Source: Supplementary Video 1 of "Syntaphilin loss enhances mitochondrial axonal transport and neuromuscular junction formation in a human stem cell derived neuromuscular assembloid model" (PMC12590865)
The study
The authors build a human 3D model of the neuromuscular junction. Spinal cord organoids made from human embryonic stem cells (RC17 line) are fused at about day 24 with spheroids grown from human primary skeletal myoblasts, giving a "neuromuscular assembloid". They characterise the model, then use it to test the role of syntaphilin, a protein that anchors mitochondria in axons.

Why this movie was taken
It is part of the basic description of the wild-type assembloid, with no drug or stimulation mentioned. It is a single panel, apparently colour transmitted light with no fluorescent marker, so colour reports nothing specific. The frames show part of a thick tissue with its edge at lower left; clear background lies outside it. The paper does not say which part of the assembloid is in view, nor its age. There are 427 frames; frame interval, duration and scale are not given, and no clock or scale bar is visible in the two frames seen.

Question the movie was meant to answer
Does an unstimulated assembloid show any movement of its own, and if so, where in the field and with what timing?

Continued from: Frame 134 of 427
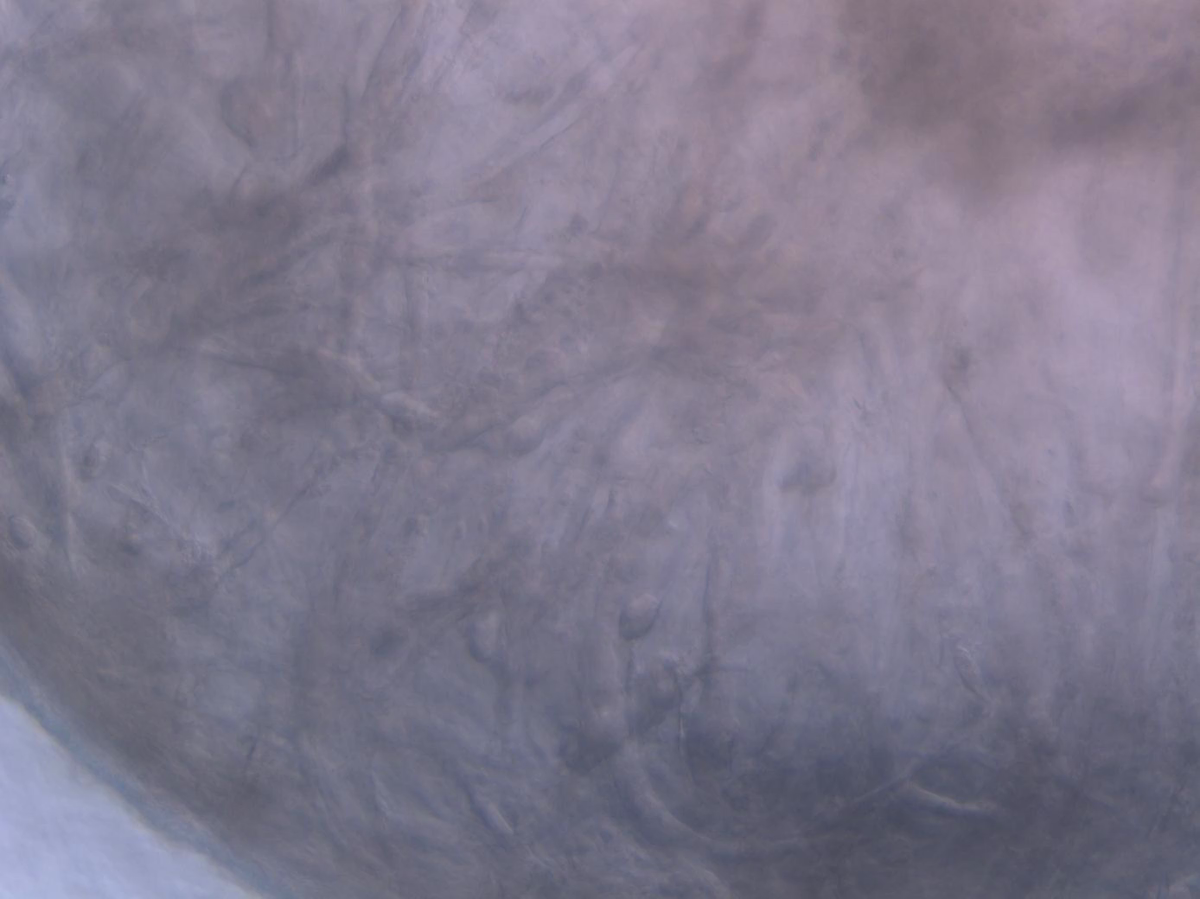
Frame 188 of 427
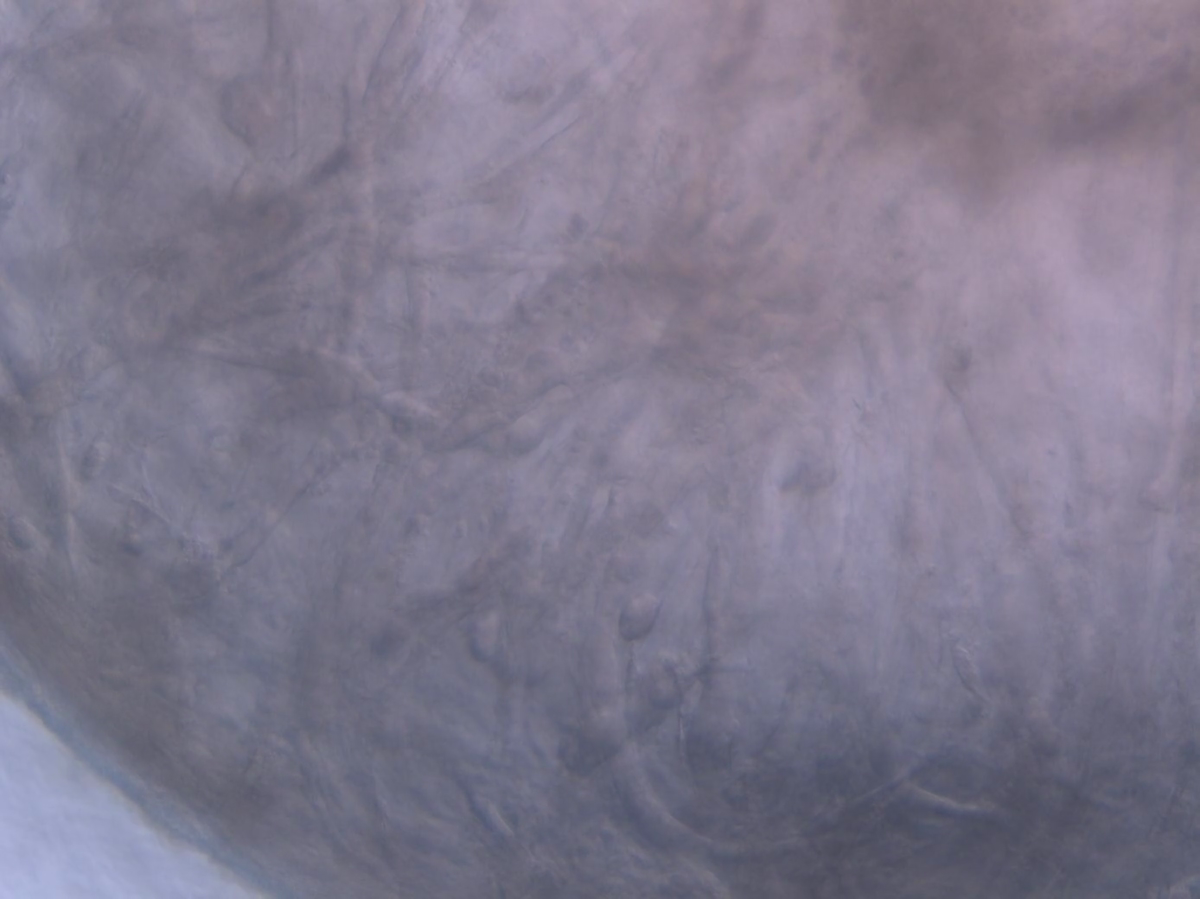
After its contraction the tissue goes quiet, and local twitching then returns step by step. From frame 135 to 152 no part moves by more than a twentieth of a cell width; the last small residue of displacement just fades away. A single jerk of the long fibres near the dense mass comes at 154. From about frame 170 these fibres, the rim and the upright fibre beside its rounded cell begin twitching again, each for a frame or two. The stalked cell, the oval cell below it and the layer around them have fully regained their resting appearance.

This silence repeats the stillness of the first frames, although nothing shows whether those also followed a contraction. After a long contraction, muscle may be briefly less responsive, or spinal neurons may be depressed after a burst, through weakened synapses or slow ionic currents. Because separate fibre groups all fall silent and recover over a similar period, a shared cause such as the neural network is attractive, but it is a guess.

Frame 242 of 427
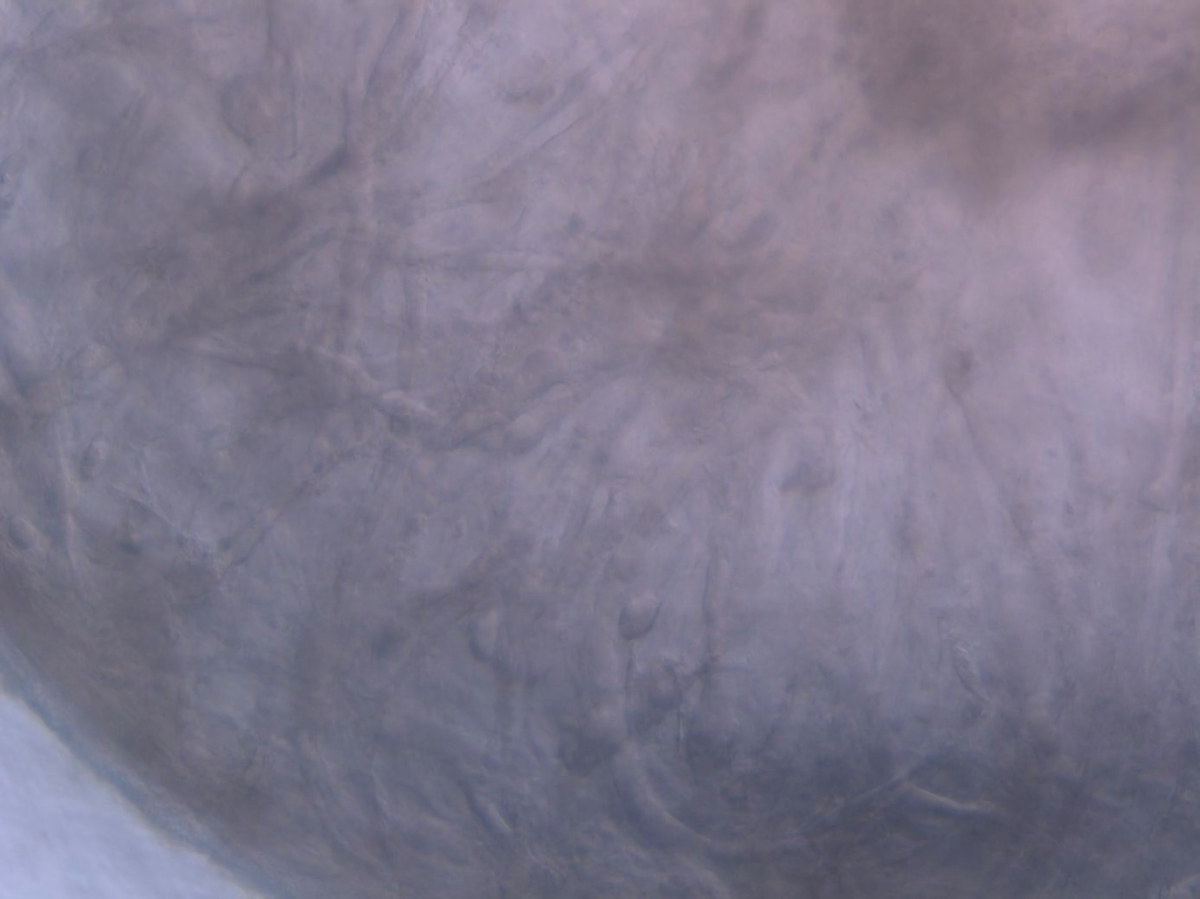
Local twitching is frequent again, with some part of the tissue displaced in about three quarters of the frames, but no whole-tissue contraction occurs. The long fibres near the dense mass pull repeatedly around frames 190 to 208. The rim and the cells just inside it are drawn inward every few frames, strongly at 239, and the upright fibre near the rim jumps at 193, 206, 209, 222 and 238. At frame 215 the patch rimward of the converging profiles darkens for one frame and recovers by the next, as at 91 and 114. After each event the tissue springs back, and the layer around the stalked cell stays at rest.

The same few places act again and again, with much the same direction of pull, so the same groups of myotubes are probably being reactivated, each through its own attachment to the matrix. The intervals vary widely, which argues against a fixed pacemaker. This fits irregular firing of individual motor neurons, while independent membrane instability in each myotube remains possible.

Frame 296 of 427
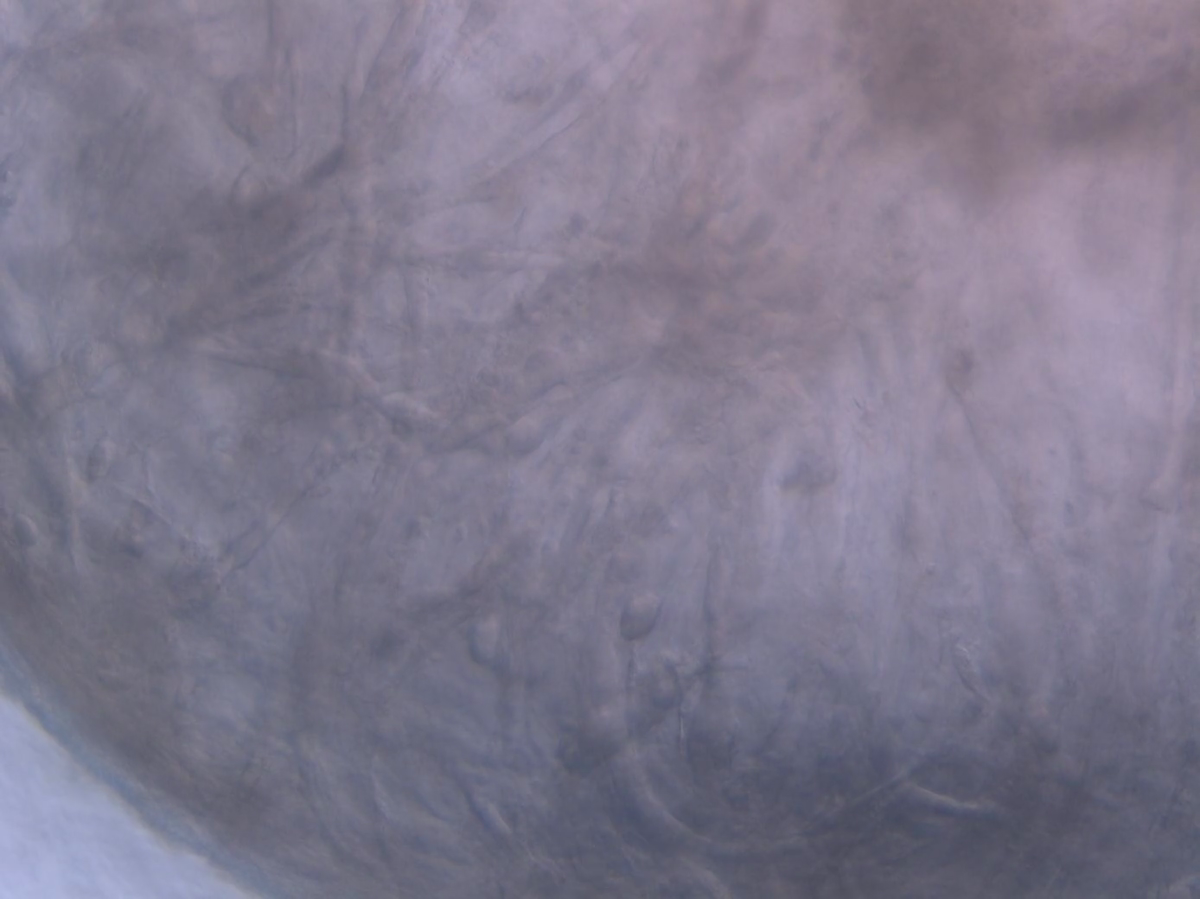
The tissue twitches almost continuously now, with some part displaced in about 85% of frames, yet it still does not contract as a whole. The upright fibre near the rim and its small rounded cell jump inward at frames 268, 281, 283 and 286, and again at 293 and 295, where they are still displaced at 296. The rim and its neighbouring cells are pulled inward at 293 and 294. Around 283 to 288 the long fibres near the dense mass shift further than in earlier twitches, by almost a fifth of a cell width at 287, and nearby tissue follows slightly. The stalked cell hardly moves.

The pulls are mostly local and short, so separate groups of myotubes are still acting largely on their own. Larger and closer pulls could mean that more fibres join each event, or that successive twitches begin to add before the matrix has recoiled. Either would fit rising motor neuron excitability, but rising muscle excitability would look the same.

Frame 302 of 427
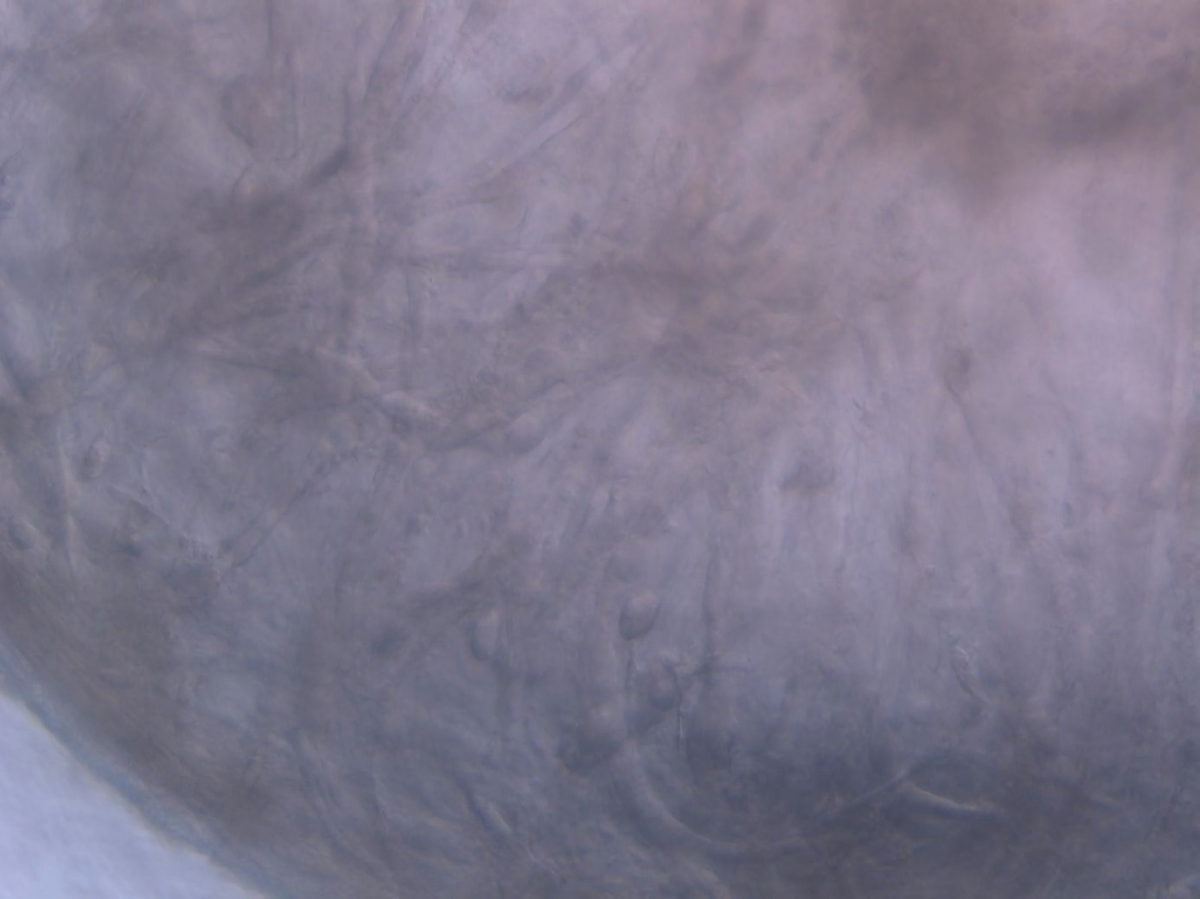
Local twitching continues, and the cells displaced at frame 296 show how quickly such a twitch ends. The upright fibre and its small rounded cell are still held inward at 297, largely return at 298 and are back at rest by 299. They then jump inward again at 300 for a single frame. The rim is also pulled inward at 297 and 298 and springs back by 299. The stalked cell and curved bright profile stay nearly fixed, so these are local pulls and not a slide of the whole sample.

The repeated jump and return fits a small group of myotubes activated twice in close succession, relaxing each time as calcium is cleared and the compliant matrix carries attached cells back. Slow passive drift would not reverse this fast or repeat. The tissue as a whole remains uncontracted, and neither nerve nor muscle can be named as the trigger.

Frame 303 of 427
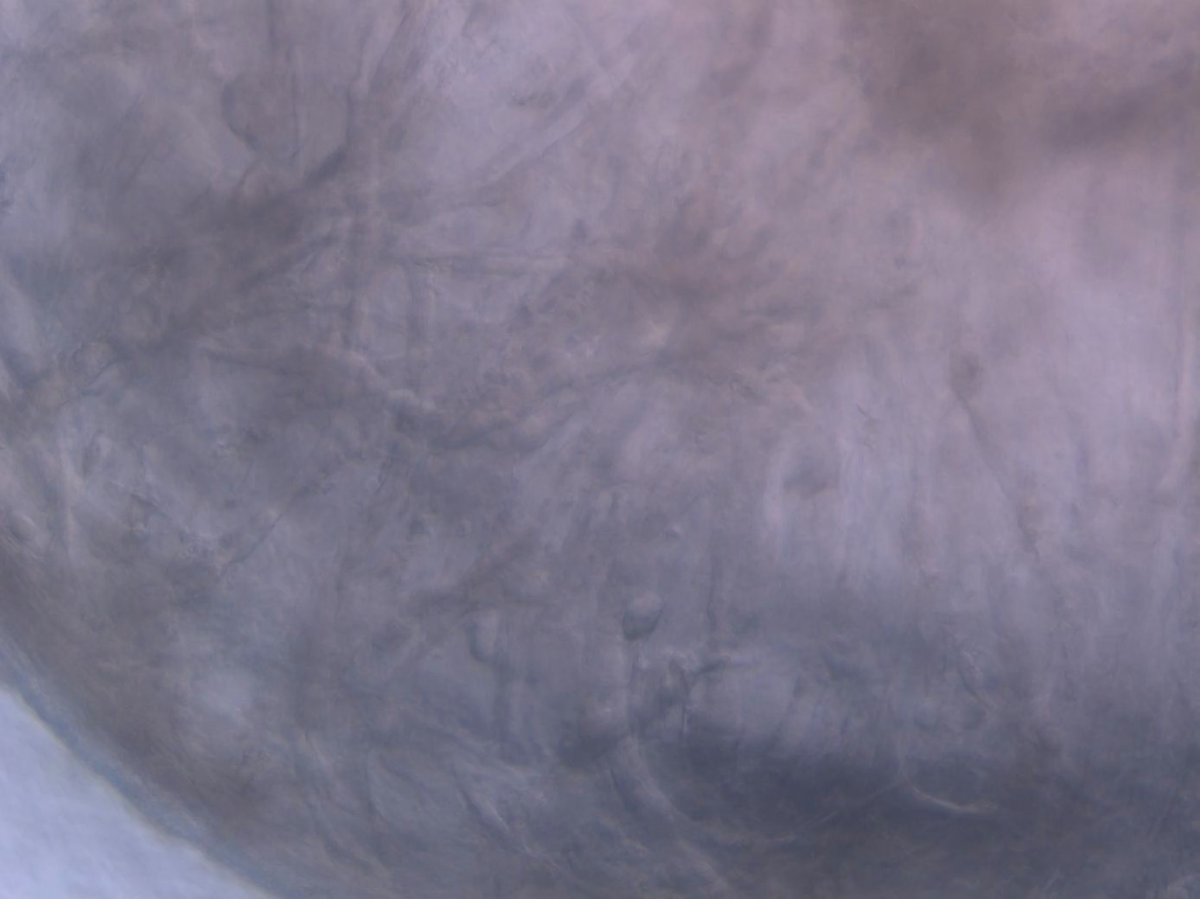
The whole tissue contracts for a second time, again within a single frame. Almost every region in view is displaced, by an average of about an eighth of a cell width, and the pattern closely repeats the contraction at frame 117. The long fibres near the dense mass and the bright tip of the converging profiles again move most and toward each other, shortening the tissue between them by about 4%. The rim jumps inward and shifts along its length. Below the stalked rounded cell the oval cell dissolves into irregular texture as that layer moves in depth.

Reaching almost the same deformation twice means that much the same fibres pull on the same attachments each time. A focus step or a knock would not be expected to draw neighbouring regions in opposite directions. The sudden switch from scattered twitches to near-simultaneous recruitment fits a network burst engaging many motor neurons. In cultured rodent spinal cord, excitatory synapses make such bursts, and blocking them leaves only sparse, asynchronous firing [PMC7198714]. Here no neural signal is recorded, so coupled muscle excitation stays possible.

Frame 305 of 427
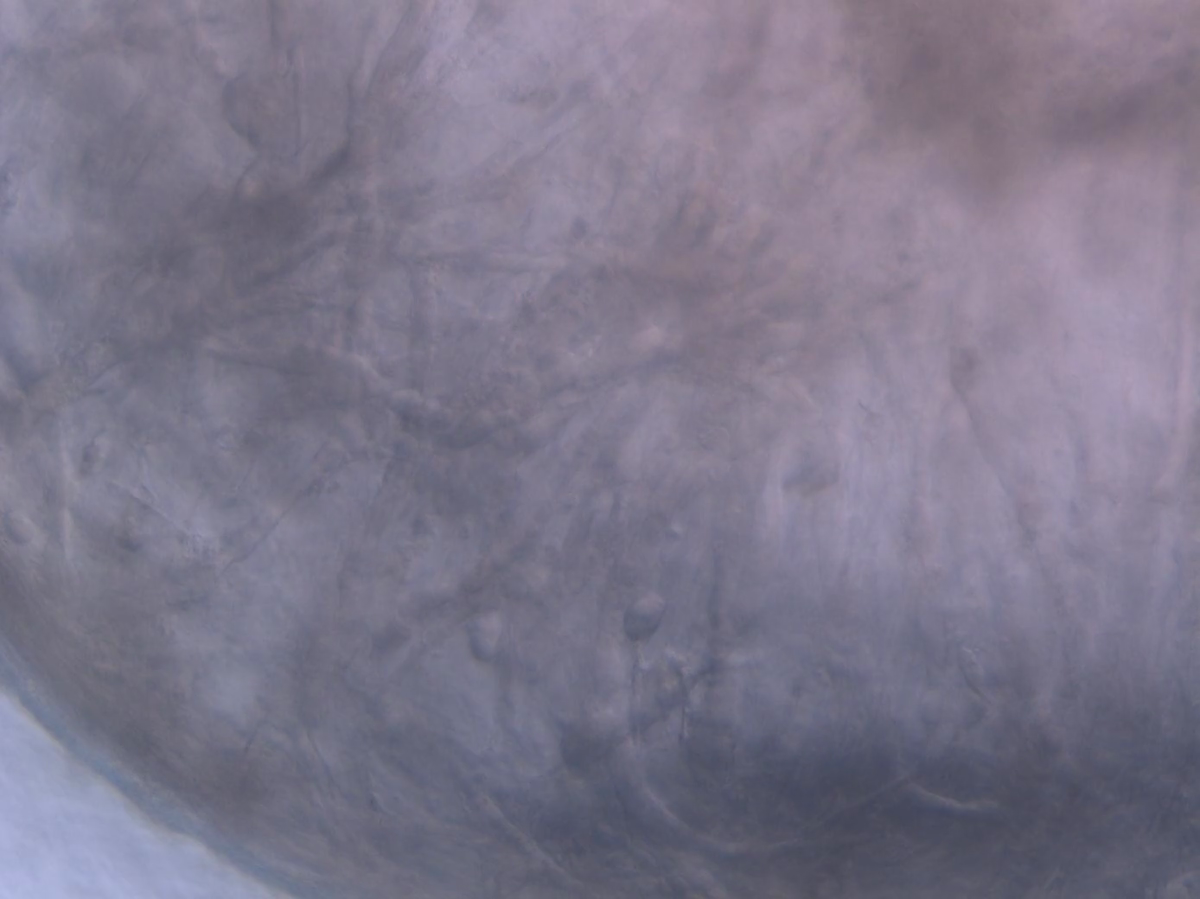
The tissue holds the contraction that began at frame 303, with no sign of overall relaxation. Its displacement is as large at 305 as at onset, and the shortening between the long fibres and the bright tip of the convergence has grown slightly at 304. The oval cell below the stalked cell is still replaced by irregular texture, and individual strands and cells go in and out of focus as the deformed tissue settles into its shortened shape.

Maintained shortening means that crossbridges keep cycling, so the myotubes are probably still being activated repeatedly. The small rearrangements from frame to frame are expected when fibre groups reach their peak tension at slightly different times and redistribute load through a shared matrix. They do not point to a drifting focus, because the opposing in-plane displacements persist. A sustained neural burst or a long muscle depolarisation could both hold the tissue this way.

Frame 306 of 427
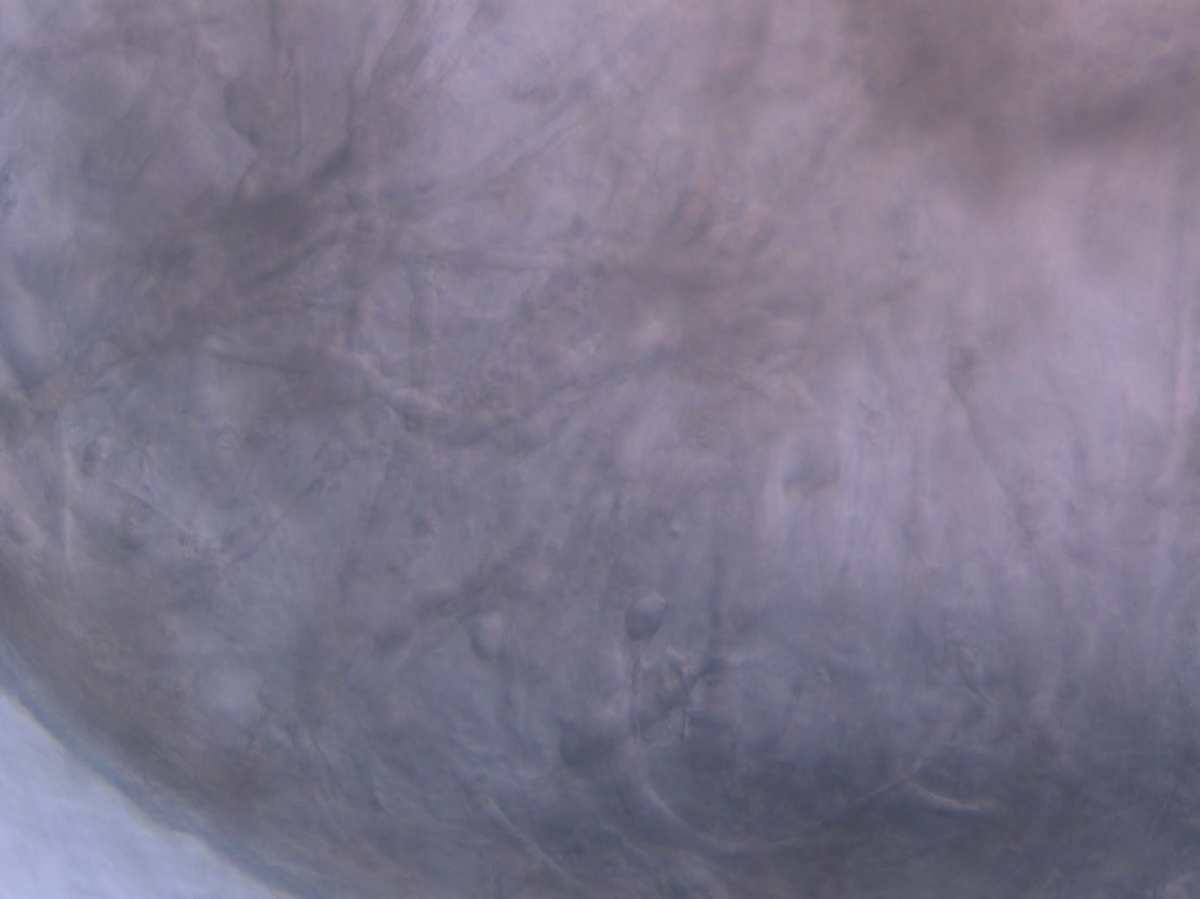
The tissue remains fully contracted, with its overall displacement as large as at onset. The long fibres near the dense mass and the bright tip of the convergence stay drawn together, the rim stays shifted, and the oval cell below the stalked cell is still absent. What changes is detail: the converging profiles regain definition, and a fine streak near the rim fades.

These small, mixed changes fit fibre groups sharing the load differently while the tissue as a whole stays short. One group tightening can lift a layer into focus while its neighbour slackens. There is no sign of the rapid, general recoil that ended the first contraction, so activation of the muscle probably continues.

